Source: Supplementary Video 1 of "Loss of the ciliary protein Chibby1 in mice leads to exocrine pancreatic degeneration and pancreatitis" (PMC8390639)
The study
The authors compare the pancreas of wild-type mice and mice lacking Cby1, looking at tissue structure, primary cilia and the acinar cells, which make digestive enzymes, store them in zymogen granules and secrete them.

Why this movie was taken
It is the wild-type (label "Cby WT") half of a live secretion test; a companion movie shows the knockout. Acini were isolated from adult pancreas, stuck to a glass-bottom dish and kept at 37 °C in FM1-43, a fluorescent membrane dye used here to follow granule exocytosis. Cerulean, a cholecystokinin analogue that stimulates secretion, was added (1 nM; time 0 in the paper's figure). Single panel: a grey image of the cells with FM1-43 intensity overlaid in pseudocolour. The white arrow points to the acinar lumen. The paper does not identify the coloured masses outside the acinus. One image per minute, for about 30 min (figure legend) or 60 min (methods); no clock is printed. Scale bar 10 µm.

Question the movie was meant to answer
Does FM1-43 fluorescence in a wild-type acinus change after stimulation, and if so where and when?

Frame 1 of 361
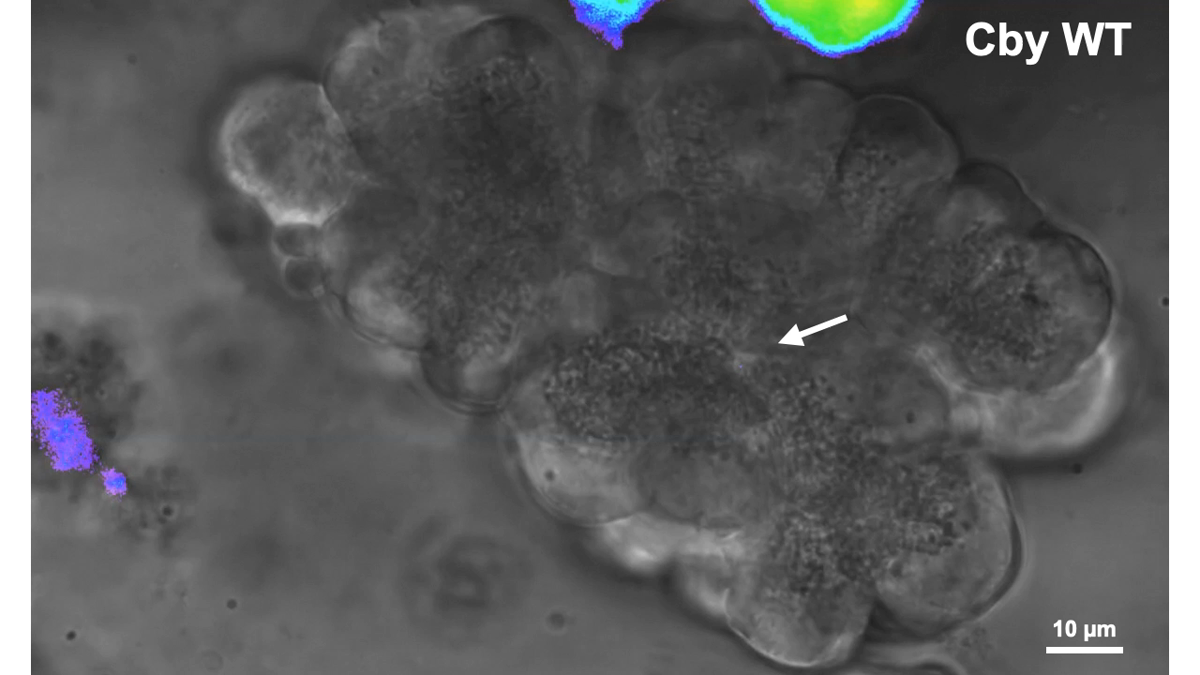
Pancreatic acinar cells, polarized and arranged around a shared lumen, make up this wild-type cluster. Each cell makes digestive enzymes in its basal cytoplasm and stores them in zymogen granules packed beneath its apical membrane. That polarity survived isolation: dark, grainy granule fields face the interior, including the lumen at the arrow, while the outward-bulging basal cytoplasm is smoother.

In acinar cells generally, cholecystokinin receptors act through Gq and IP3 to release stored calcium, which drives granules to fuse with the apical membrane. Cerulean should engage this pathway. FM1-43 fluoresces strongly once it enters membrane, so dye reaching the lumen should light up granule membrane newly opened to the outside. The test is whether signal rises at the apical pole after stimulation, as a reference for cells lacking Cby1.

At this point the cells look loaded and largely unsecreting: granules are abundant and the lumen shows almost no FM1-43 above the display threshold. The outer plasma membranes must also meet dye, yet show no overlay, so weak labelling is probably hidden and slight basal exocytosis cannot be excluded. The strongly labelled masses outside the acinus are unidentified; they may be damaged cells or debris whose exposed internal membranes bind dye, and they do not report secretion here.

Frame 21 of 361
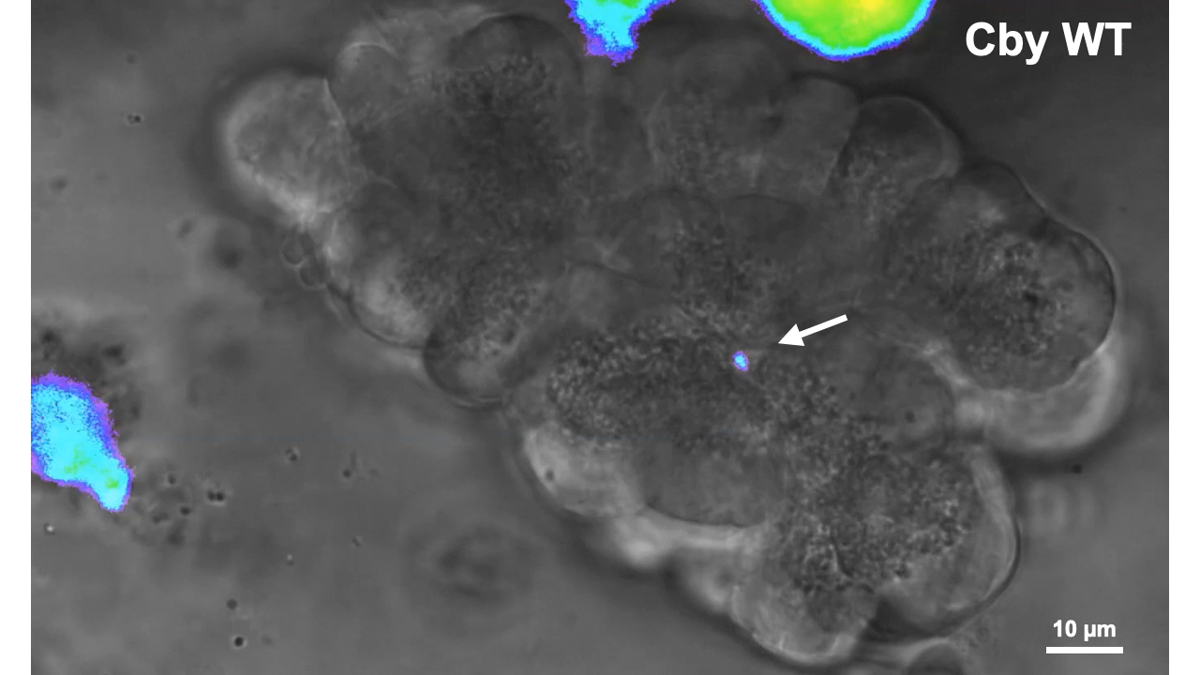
The acinus has probably begun to secrete at one small apical site. FM1-43 signal, barely detectable there at the start, has grown into a distinct spot about 2 µm across, where granule-filled poles meet beside the arrow. Mouse zymogen granules are roughly 1 µm wide, so one or a few could have fused here, exposing their membrane and contents to dye in the lumen. The rest of the cluster stays below threshold and its granule fields remain packed, so any release is still a tiny fraction of the store.

Dye arrival is a serious alternative. The unidentified masses outside the acinus also brighten, one of them strongly, which suggests FM1-43 is still loading. Dye slowly reaching the narrow lumen could therefore label apical membrane that was already there. The spot's confinement to the lumen fits both explanations; spread into the granule-rich apical cytoplasm would favour exocytosis.

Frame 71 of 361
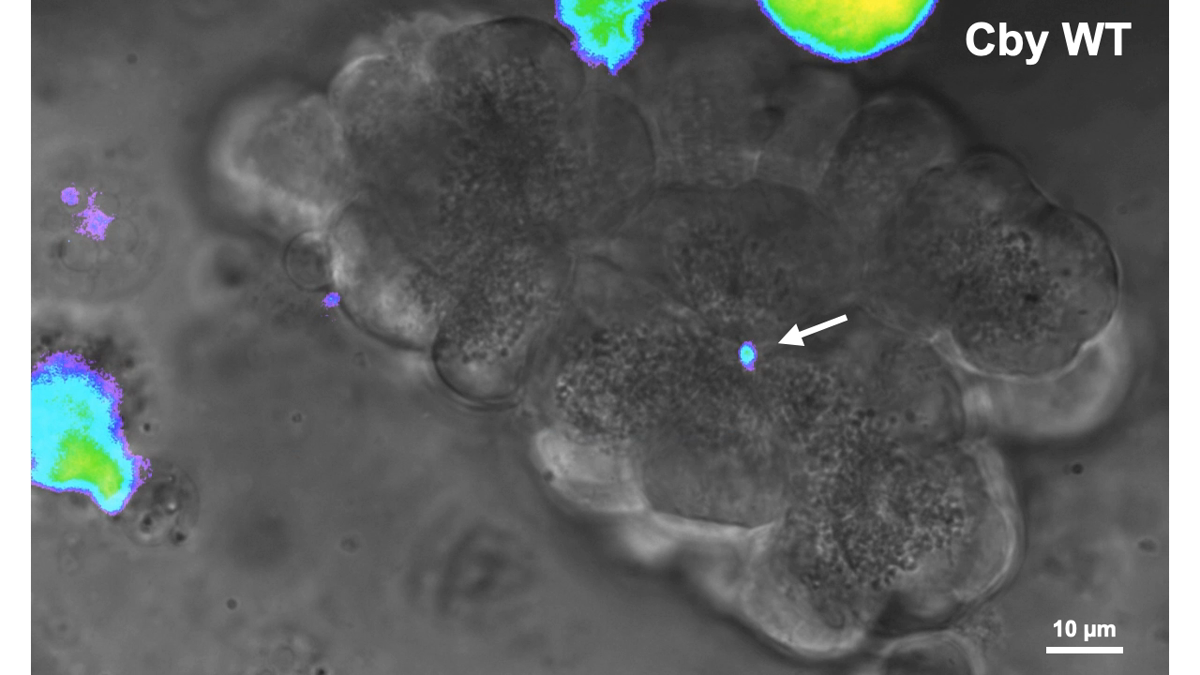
Apical membrane labelling keeps building at the single luminal site, but unevenly. The FM1-43 spot by the arrow barely changes until about 5 min, then grows and brightens to roughly 2.5 by 4 µm by 7 min, nearly twice its earlier labelled area. More granules may be fusing into this lumen, each adding membrane for the dye to enter. In other mouse acini, the first fusions follow a calcium spike within seconds (PMC3355174), so a rise lasting minutes would need repeated rounds of fusion. The granule-rich apical cytoplasm is still unlabelled and packed, so the store is barely touched. The outside masses also brighten throughout, so continued dye loading still competes with exocytosis, although the lumen gains proportionally more once its growth resumes.

A second, weak FM1-43 spot appears late on the outer, basal side of an acinar cell, beside two small clear vesicles that give way to one larger sphere. These are probably surface blebs merging or swelling, so dye uptake by damaged membrane or attached debris is likelier than basal granule fusion. A pale, round body with labelled patches also comes into view away from the acinus, perhaps a swollen dying cell drifting in.

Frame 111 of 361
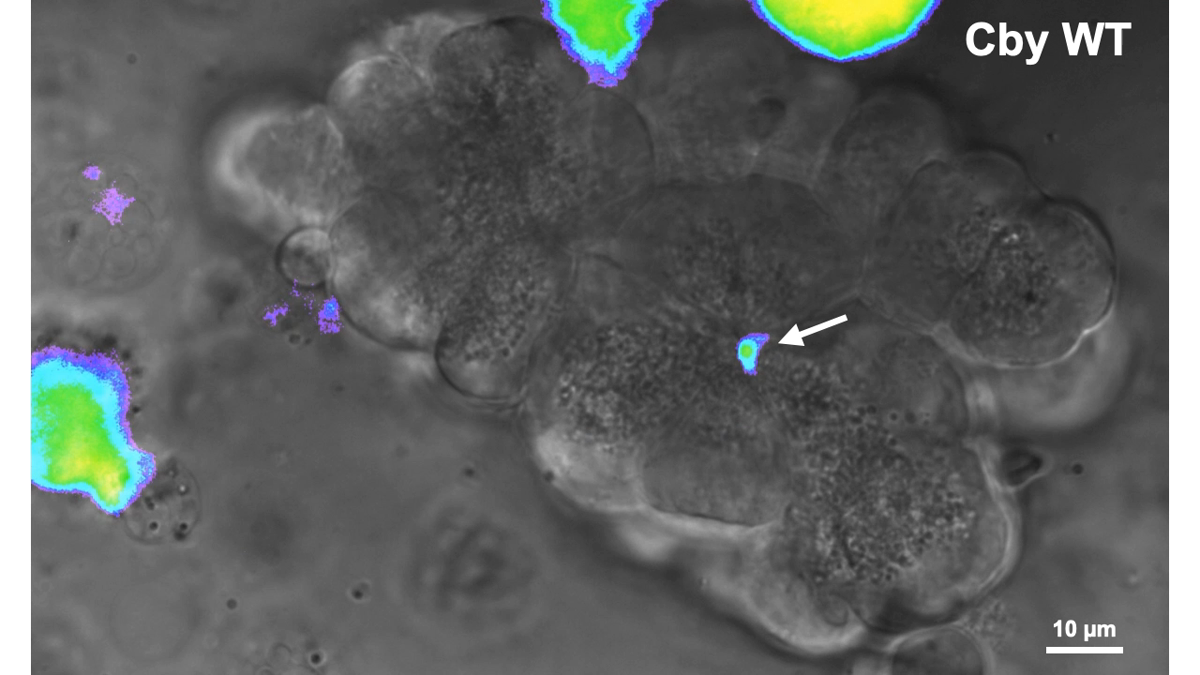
Apical membrane labelling now extends along the lumen as well as brightening. The FM1-43 spot gains a thin side arm at about 9 min, and the arm thickens minute by minute, so that by 11 min the bent shape measures about 4.5 by 5.5 µm with a brighter core. Acinar lumens in general branch into narrow clefts between neighbouring cells, so the arm probably marks either granules fusing along such a cleft or dye reaching more of it. The growth is smooth at one-minute resolution and shows no jump that would mark a single fusion event. The stronger point for local fusion is proportion: the labelled area at the lumen doubles over these minutes, while the outside masses gain far less, though the display threshold could exaggerate the contrast. The surrounding granule-rich cytoplasm stays unlabelled and mostly packed. One outer lobe shows a smaller granule field, but its outline and focus also shift, so this is not evidence of granule loss.

The basal signal spreads outward into faint material beside the bleb rather than into the cell, strengthening the case for shed membrane or debris over basal exocytosis.

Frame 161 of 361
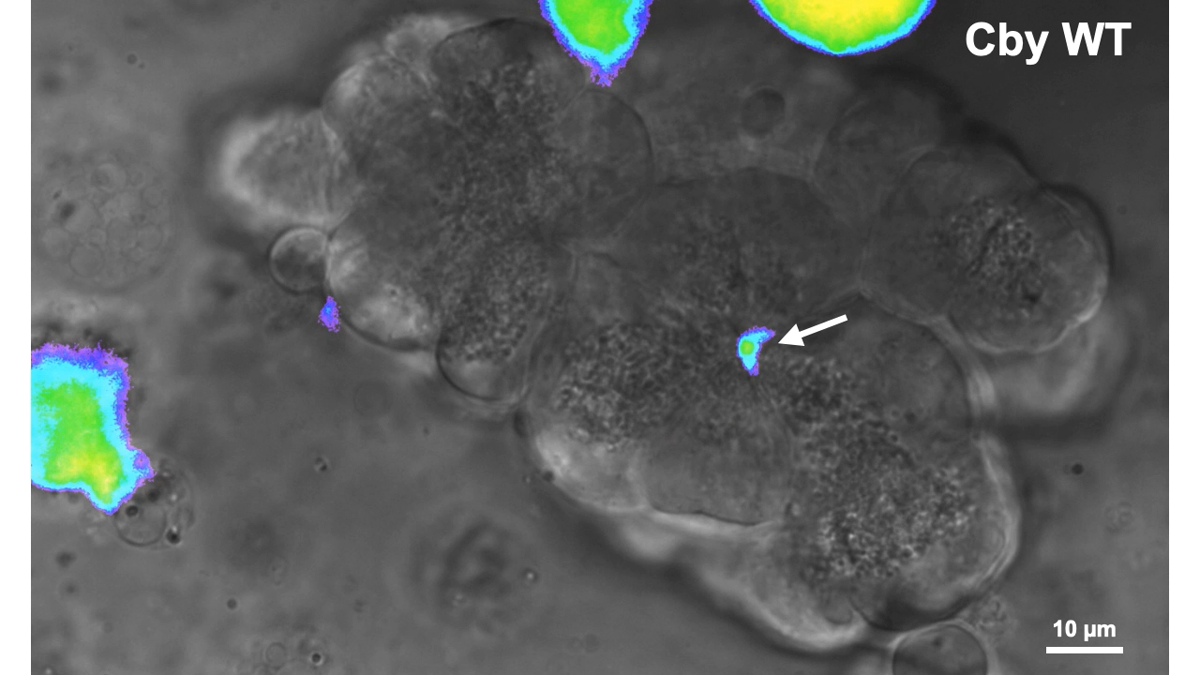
The acinar lumen keeps gaining labelled membrane while FM1-43 signal elsewhere levels off or falls, so local granule fusion now looks likelier than general dye loading. The bent spot's side arm lengthens by roughly 1 µm and brightens, although its core changes little. Over the same interval, the weak patches on the round body and the debris beside the bleb drop below threshold, and the large outside masses stop brightening. A few granules may be adding membrane along a cleft between neighbouring apical poles. Slow dye entry into that narrow space remains possible, and a slight focus drift could alter all of these signals.

Release still appears small: the granule fields remain packed and the apical cytoplasm around the lumen stays unlabelled.

The basal bleb swells without lighting up, and the small signal next to it does not spread into the cell. This again suggests local membrane damage or attached debris, not basal secretion.

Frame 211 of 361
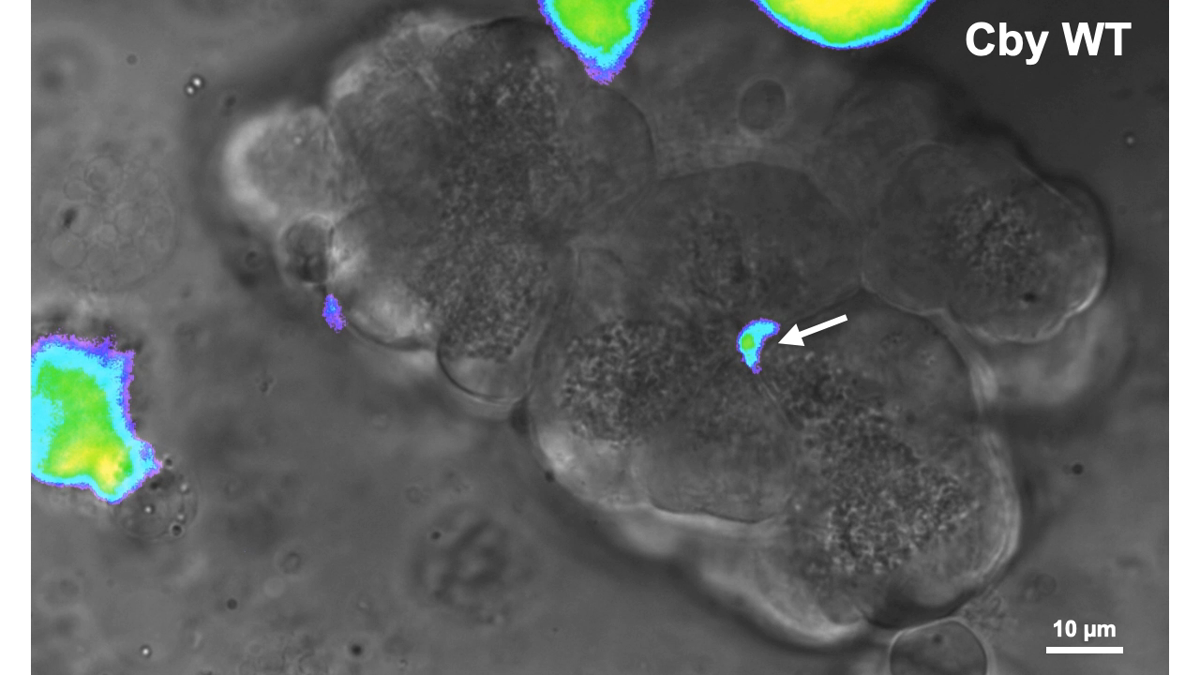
The acinar lumen ends these minutes with more labelled membrane, mostly along the side arm, but the gain is not a steady one. FM1-43 dims slightly until 18 min, then the lumen brightens in a single minute and holds that level to 21 min, with the arm thicker and the core no brighter. The outside mass and the small basal patch dip and recover in the same minute, so part of this step is probably a focus or brightness change shared by the whole field. The lumen still gains more overall than the outside masses do, which leaves room for some granule fusion along the cleft between neighbouring apical poles, though dye diffusing further along it would look similar. Labelling has not moved into the granule-rich cytoplasm. The granule fields shift in texture and extent, but focus changes too, so emptying cannot be claimed.

On the basal side, the bleb stays round, about 8 µm across, until 19 min, then becomes a darker, irregular body. It may be retracting as cortical actin and myosin rebuild beneath its membrane, or it may have ruptured and collapsed. It gains no visible FM1-43 signal, and the small patch beside it persists without entering the cell, so this surface change still gives no evidence of basal secretion.

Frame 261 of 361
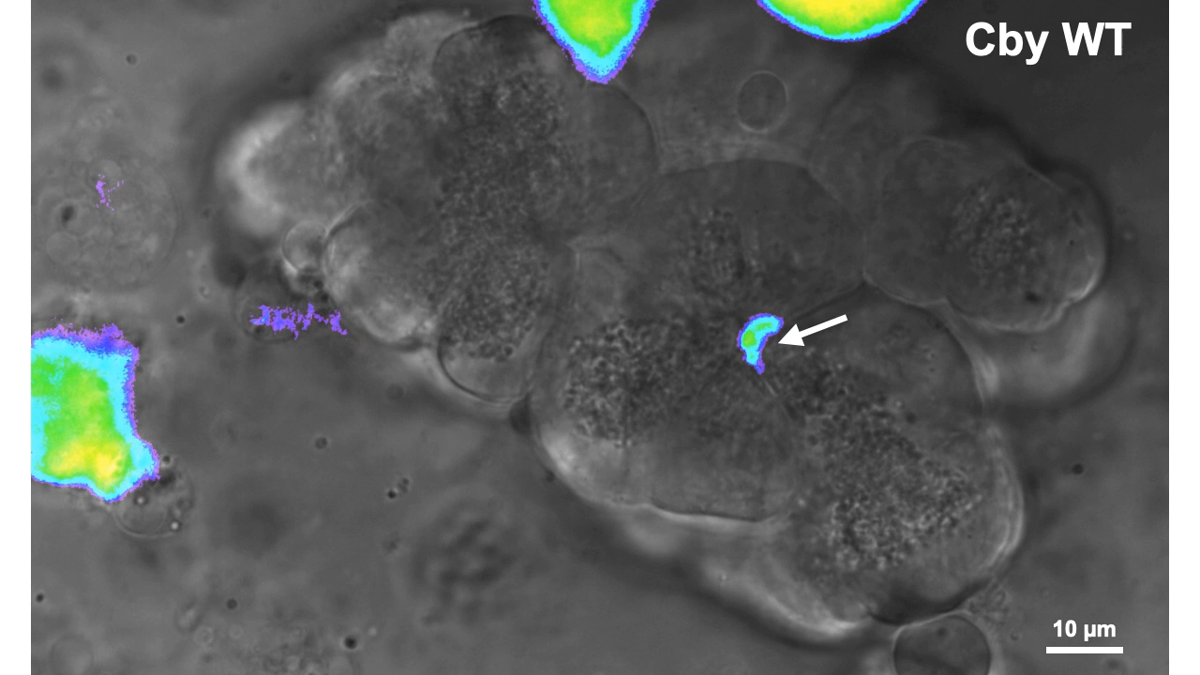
The acinus still shows labelled membrane only at its lumen, where any true gain is now slow. FM1-43 in the side arm ends close to the level of the core, and the bent shape reaches about 6 by 8 µm. Most of this appears in one minute, at 26 min, just after a dip, and in that same minute the outside masses, the basal material and weak patches on the distant round body all brighten. A shared focus or brightness change therefore accounts for much of the step. The lumen gains somewhat more than the outside masses, so a few more fusions or further dye entry along the cleft already labelled remain possible. The apical cytoplasm stays unlabelled and the granule fields packed, so there is no sign of large-scale release.

The basal surface is more active. The collapsed bleb gives way to new rounded protrusions that change size and number, which suggests repeated blebbing where the cortex is weak. Beside them a pale, grainy body with an attached vesicle appears, probably shed or dying-cell material. Its FM1-43 patches come and go, then spread across it without entering the acinar cell.

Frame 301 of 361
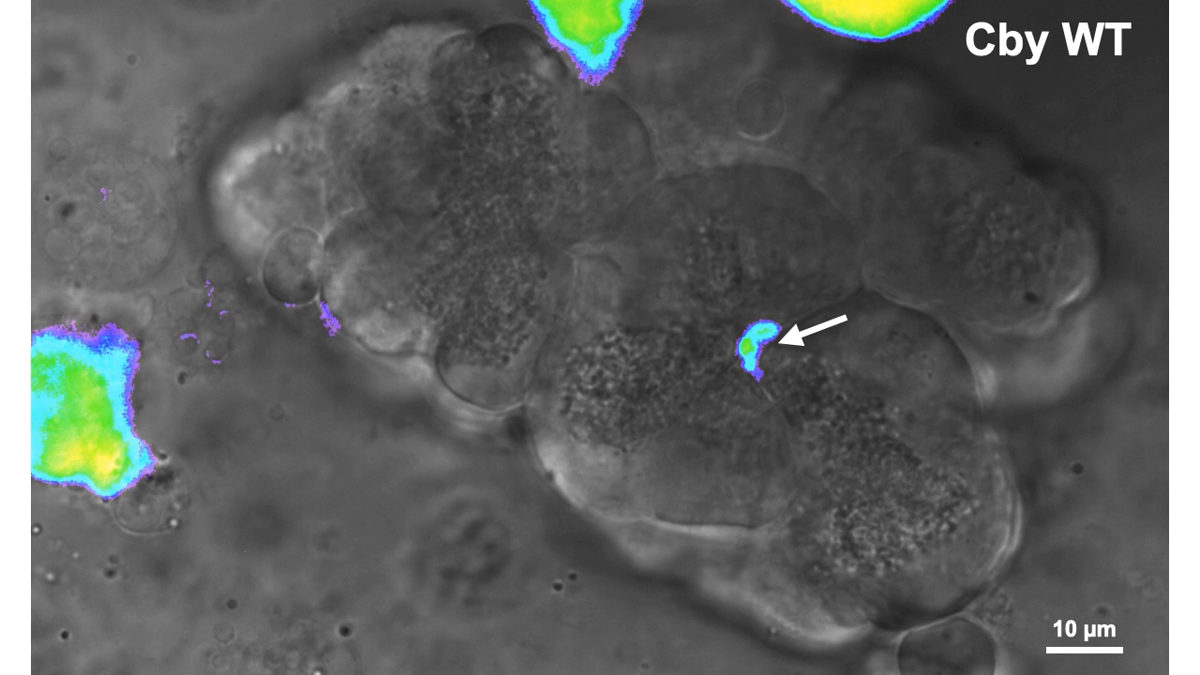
Luminal membrane labelling has stopped growing, so net addition of membrane at the acinar apex has probably reached a plateau. FM1-43 keeps its bent outline by the arrow, but the side arm dims slightly instead of continuing to rise. Fusion may have slowed, or endocytosis may now balance it; a small focus shift or bleaching could also explain so slight a dimming. The granule fields stay packed and no label spreads into the apical cytoplasm, so most of the store appears unreleased.

The basal bleb expands from about 5 to 8 µm and remains clear, consistent with cytosol pushing out membrane that has come away from a weakened cortex. The grainy body beside it disappears, leaving a compact FM1-43 patch against the cell's outer edge. A vesicle-filled body later appears farther out, perhaps the same one detached, with label along its vesicle rims. This pattern supports dye binding shed or damaged membrane, not basal secretion.

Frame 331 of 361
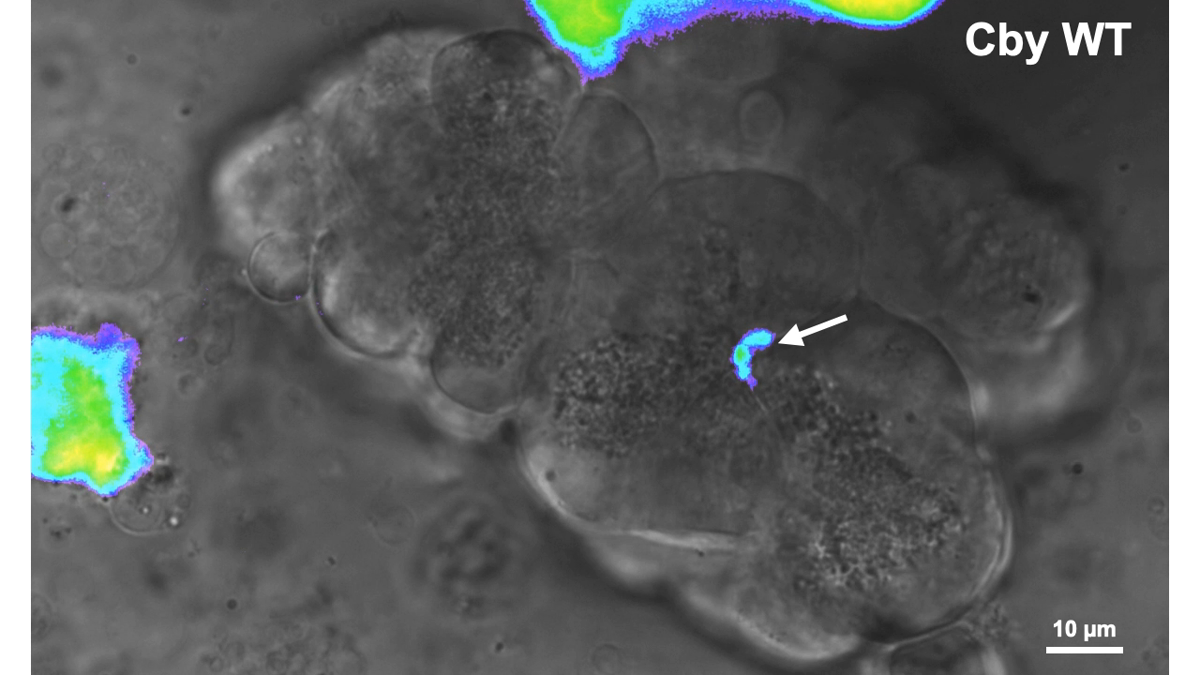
The acinus is now losing labelled membrane from view at its lumen, so the plateau is giving way to a decline. FM1-43 keeps its bent shape, but the arm thins, the brightest part of the core shrinks to about a third of its area, and the whole shape slides back by about a micrometre. Endocytosis could narrow the lumen, but internalized membrane would carry dye with it, and no label appears in the apical cytoplasm; diluted vesicles could still sit below threshold. A focus change is at least as likely. Granules in the cells next to the lumen blur over the same minutes, and the weak patches on the distant round body, the shed material and the basal edge fade together at about 32 min. Bleaching could add to it. The granule fields still look packed where they stay in focus, so most stored enzyme is apparently retained.

The basal bleb stays clear and essentially unlabelled without collapsing. Outside the acinus, a labelled bridge appears between two of the unidentified masses and widens, probably as damaged material spreads or drifts into focus. The medium therefore still contains strongly labelled membrane even as the luminal signal wanes.

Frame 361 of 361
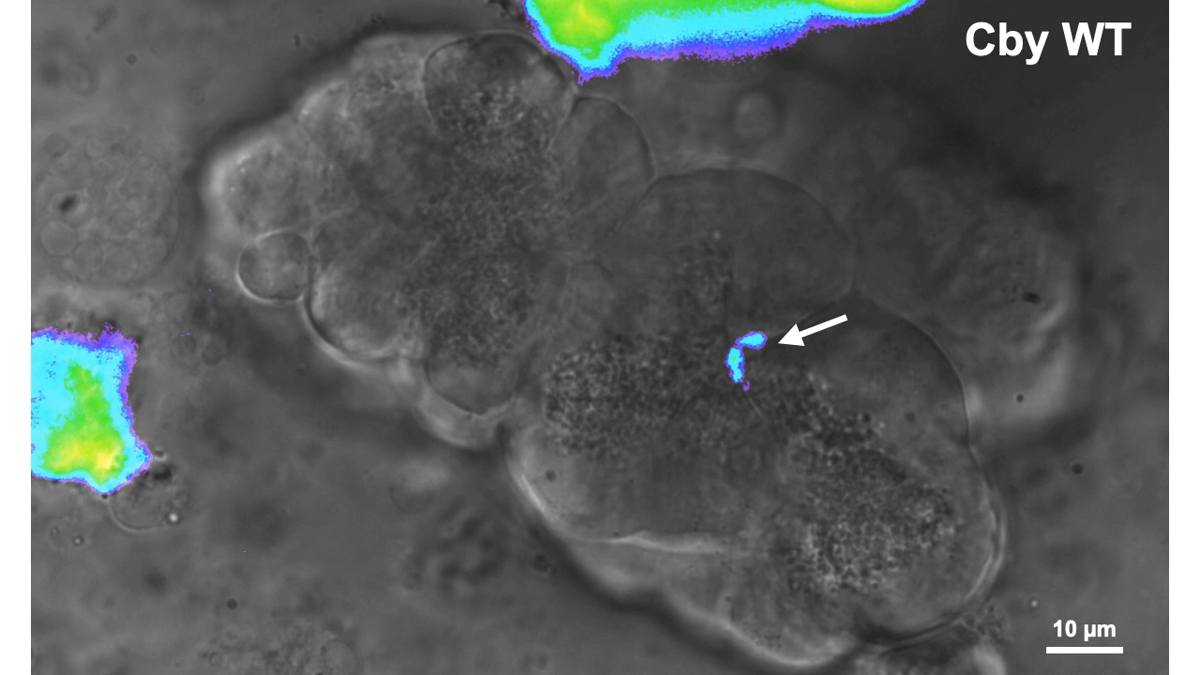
The acinar lumen ends the recording with clearly less labelled membrane in view, so the decline has continued. FM1-43 loses the last of its bright core, and the bent shape thins at the bend until core and arm are nearly separate; the labelled area drops by about a fifth in three minutes. Endocytosis after a small burst of fusion could shrink the apical membrane, but still no labelled vesicles appear in the cytoplasm. The lumen leaving the focal plane explains the loss at least as well, because the neighbouring granules blur further and a smooth round body in a nearby cell, probably its nucleus, has turned from dark to bright. Bleaching may add to it. Dye has not simply run out, since the bridge between the outside masses thickens and brightens.

The granule fields that stay sharp remain packed, and the basal bleb stays round, about 9 µm across, and essentially unlabelled beyond flickering specks at its neck.

Overall, this wild-type acinus gained signal within about a minute at one apical lumen, extended it along a probable cleft until about 26 min, then lost about a third of the labelled area by 36 min. That location fits limited apical exocytosis, but without an unstimulated control, slow dye entry into the lumen is not excluded.

